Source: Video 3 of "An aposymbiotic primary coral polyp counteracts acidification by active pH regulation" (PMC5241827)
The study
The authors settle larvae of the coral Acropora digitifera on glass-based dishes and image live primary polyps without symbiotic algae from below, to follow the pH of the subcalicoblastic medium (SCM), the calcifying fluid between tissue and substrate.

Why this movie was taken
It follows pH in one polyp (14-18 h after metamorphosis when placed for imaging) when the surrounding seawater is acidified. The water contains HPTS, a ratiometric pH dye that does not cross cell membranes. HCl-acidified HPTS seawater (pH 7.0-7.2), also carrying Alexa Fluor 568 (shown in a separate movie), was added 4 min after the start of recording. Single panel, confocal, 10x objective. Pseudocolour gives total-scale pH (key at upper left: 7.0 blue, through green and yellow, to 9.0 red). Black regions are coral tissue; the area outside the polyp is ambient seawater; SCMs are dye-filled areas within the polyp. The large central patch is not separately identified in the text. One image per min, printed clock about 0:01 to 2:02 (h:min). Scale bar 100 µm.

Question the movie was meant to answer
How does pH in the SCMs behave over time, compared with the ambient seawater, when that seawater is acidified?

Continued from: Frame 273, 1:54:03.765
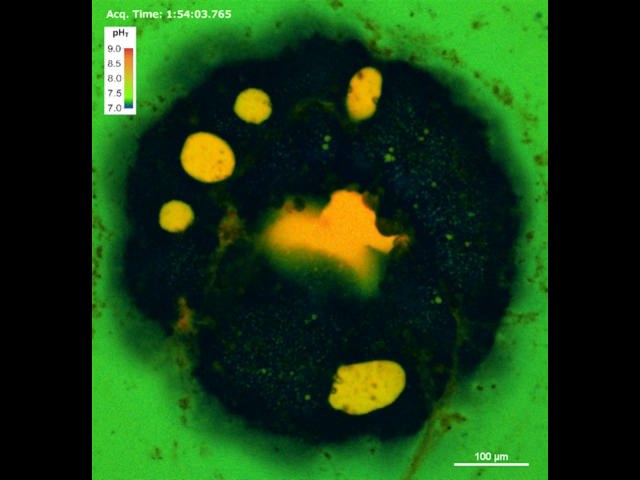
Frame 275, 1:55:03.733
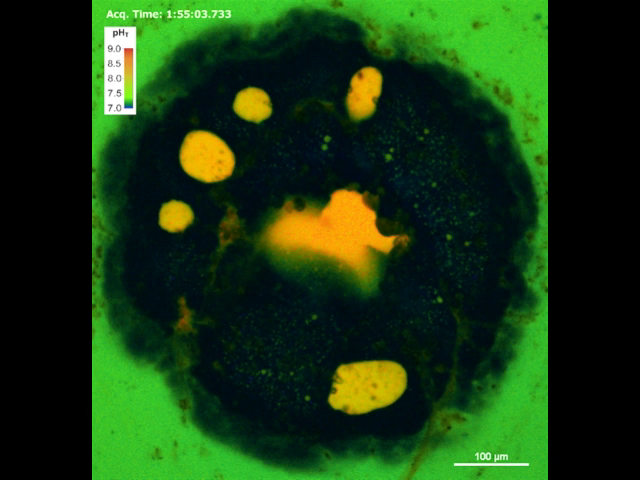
The polyp makes its fourth broad outward pulse. Within one minute the hazy rim becomes a lobed, partly dyed skirt around nearly the whole circumference, reaching roughly 10-20 µm farther in most places and about 30 µm at the notch, much of which it covers. Muscle relaxation or inflation by internal fluid again probably lowers the free lip toward the glass. Pulses near 23, 50, 85 and 115 min lie 27-35 min apart, so a loose rhythm of about half an hour now seems more plausible than my earlier "intermittent activity" suggested.

The two upper trio pockets extend outward by about 2-3 µm while their inner edges hardly move, and the fused pocket's outer side shifts the opposite way. The calicoblastic layer is thus stretched radially rather than carried along. The inclusion-rich pocket's inner end blurs, perhaps because its roof tilts or lifts locally.

SCM pH shows no dip against a bath near 7.2; if anything the outermost and inclusion-rich pockets rise slightly. The central patch is unchanged.

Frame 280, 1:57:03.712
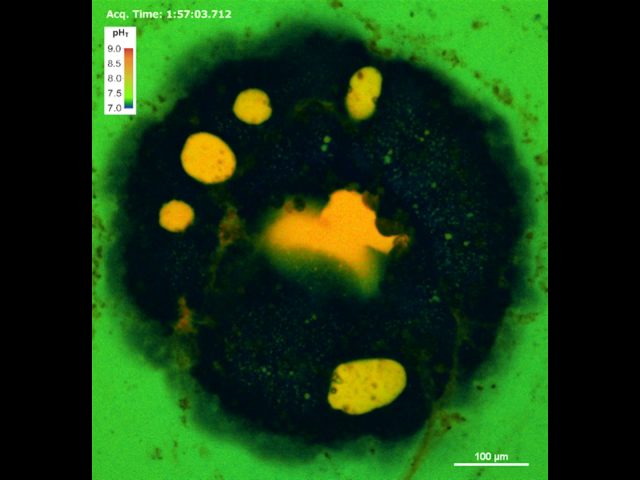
The polyp ends its fourth spread by contracting its free margin, while its SCM pockets change pH in opposite directions. The skirt begins to soften by 1:56, and by 1:57 its outline has become haze drawn back roughly 10-20 µm around much of the circumference, probably as the lip folds and lifts. The two upper trio pockets and the fused pocket slip inward by about 2-3 µm, again fitting elastic recoil of the calicoblastic layer.

The outermost trio pocket rises from about 8.2 to nearly 8.35, and the uppermost gains slightly, while the inclusion-rich upper pocket falls from about 8.3 to 8.1. The edge of its inner end sharpens again. The loss is greatest toward its outer end, so the inner end is once more slightly the more alkaline. A shared influx of bath water, still near 7.2, would not raise some pockets, so local proton export probably varies; a small leak into the falling pocket during recoil remains possible. Similar out-of-step swings occurred without a broad pulse, so contraction is not required. The central patch stays near 8.4.

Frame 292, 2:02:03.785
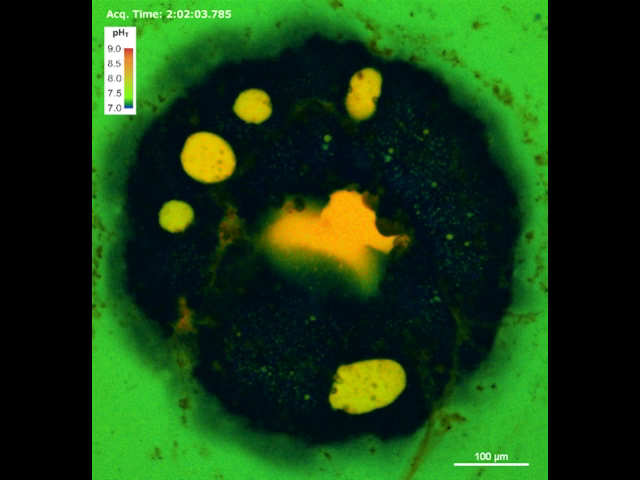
The calicoblastic tissue ends the recording still holding its SCM alkaline, although most pockets lose pH in these last minutes. The outermost trio pocket falls furthest, from about 8.35 to 7.95; with highs near 87, 100, 110 and 117 min, pulsed proton export looks more plausible. The middle and uppermost pockets slip to about 8.15 and 8.1, and the fused pocket to just under 8.0. A fall in nearly all pockets has followed each of the four margin pulses by a few minutes, so local oscillations probably sit on a common influence, such as more acid entry or lower export after contraction. The central patch shifts slightly the same way, so a small imaging component is possible, but most of these falls are larger. The inclusion-rich pocket, which had already dropped, recovers to about 8.15.

The free margin keeps drawing in or lifting, leaving a sharper basal edge, and a few tiny spaces appear or fade.

After nearly two hours in acidified seawater, now about 7.2, every large pocket remains at least 0.7 units higher. Since the Alexa Fluor tracer entered all of them, passive equilibration cannot explain this. Recovery from the acid is substantial but unstable. The central patch stays near 8.4.

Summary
The polyp's calicoblastic layer encloses pockets of subcalicoblastic medium (SCM) against the glass and keeps them alkaline, probably by exporting protons against a continuing acid leak. At 1-5 min the six large pockets read about 8.4-8.5, in seawater just under 8. By 6 min the seawater had dropped to about 7.15 while the SCM had not yet changed. The pockets then fell within minutes, to about 7.7-8.0 at 10-12 min, so the tissue delayed and limited acidification without preventing it. In the companion recording the Alexa Fluor tracer entered all of them, half-filling them in 4-5 min, so they are slowly leaky rather than sealed. pH nevertheless recovered at different rates, slowly to 24 min, with a plateau to about 58 min and a further rise from about 60 min. By 84 min the middle trio pocket approached 8.3. Later several pockets oscillated out of step, and at 122 min they ranged from about 7.95 to 8.15, in a bath near 7.2. Meanwhile the two lower pockets fused at about 35-38 min, the middle trio pocket grew by nearly half in area, and the free margin pulsed outward near 23, 50, 85 and 115 min. The pulses brought no immediate pH dip, but falls followed within minutes.

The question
The movie answers the question clearly for this polyp. SCM pH fell after the seawater was acidified, but later and much less than seawater pH, then partly recovered while the bath stayed near 7.2. The 5 and 6 min frames show the bath dropping first, 12 min shows the SCM decline, and 22, 68 and 84 min show recovery. The last frame shows every large pocket still at least 0.7 units above seawater, though below its starting pH and fluctuating. Because the tracer shows exchange with the bath, recovery against the gradient implies active regulation, but pH alone cannot separate proton export, leak, CO₂ entry and mineral deposition. The values are estimates from the pseudocolour key, with no unacidified control for this polyp. In the study's other acidified polyp, several pockets fell below the bath before recovering, so the size of the drop is not general.

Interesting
1. The central patch dipped by only about 0.1 and then stayed near 8.4, even though every large pocket acidified and tracer filled it too, a few minutes later than the pockets. It is therefore not isolated; it may be gastric fluid or a large, strongly regulated or well-buffered space. Tracer entry is clear, the identity is not. Z-stacks and a pH microelectrode would test this.

2. Neighbouring pockets changed pH out of step, and the outermost trio pocket peaked four times, near 87, 100, 110 and 117 min. This could reflect local pulses of proton export. The swings are fairly secure, their cause less so. Faster imaging with calcium indicators, transport inhibitors and an inert leak tracer would separate export from leak.

3. The margin spread and retracted four times, 27-35 min apart, stretching the nearby SCM pockets by a few micrometres, and pH fell in most pockets in the minutes after each retraction. Movement may slightly increase leak or reduce export. The movement is clear, but four pulses make the rhythm and the pH link tentative, part of the smaller falls may be an imaging shift, and swings also occurred without pulses. Longer recordings in normal seawater, with and without a muscle relaxant, would help.

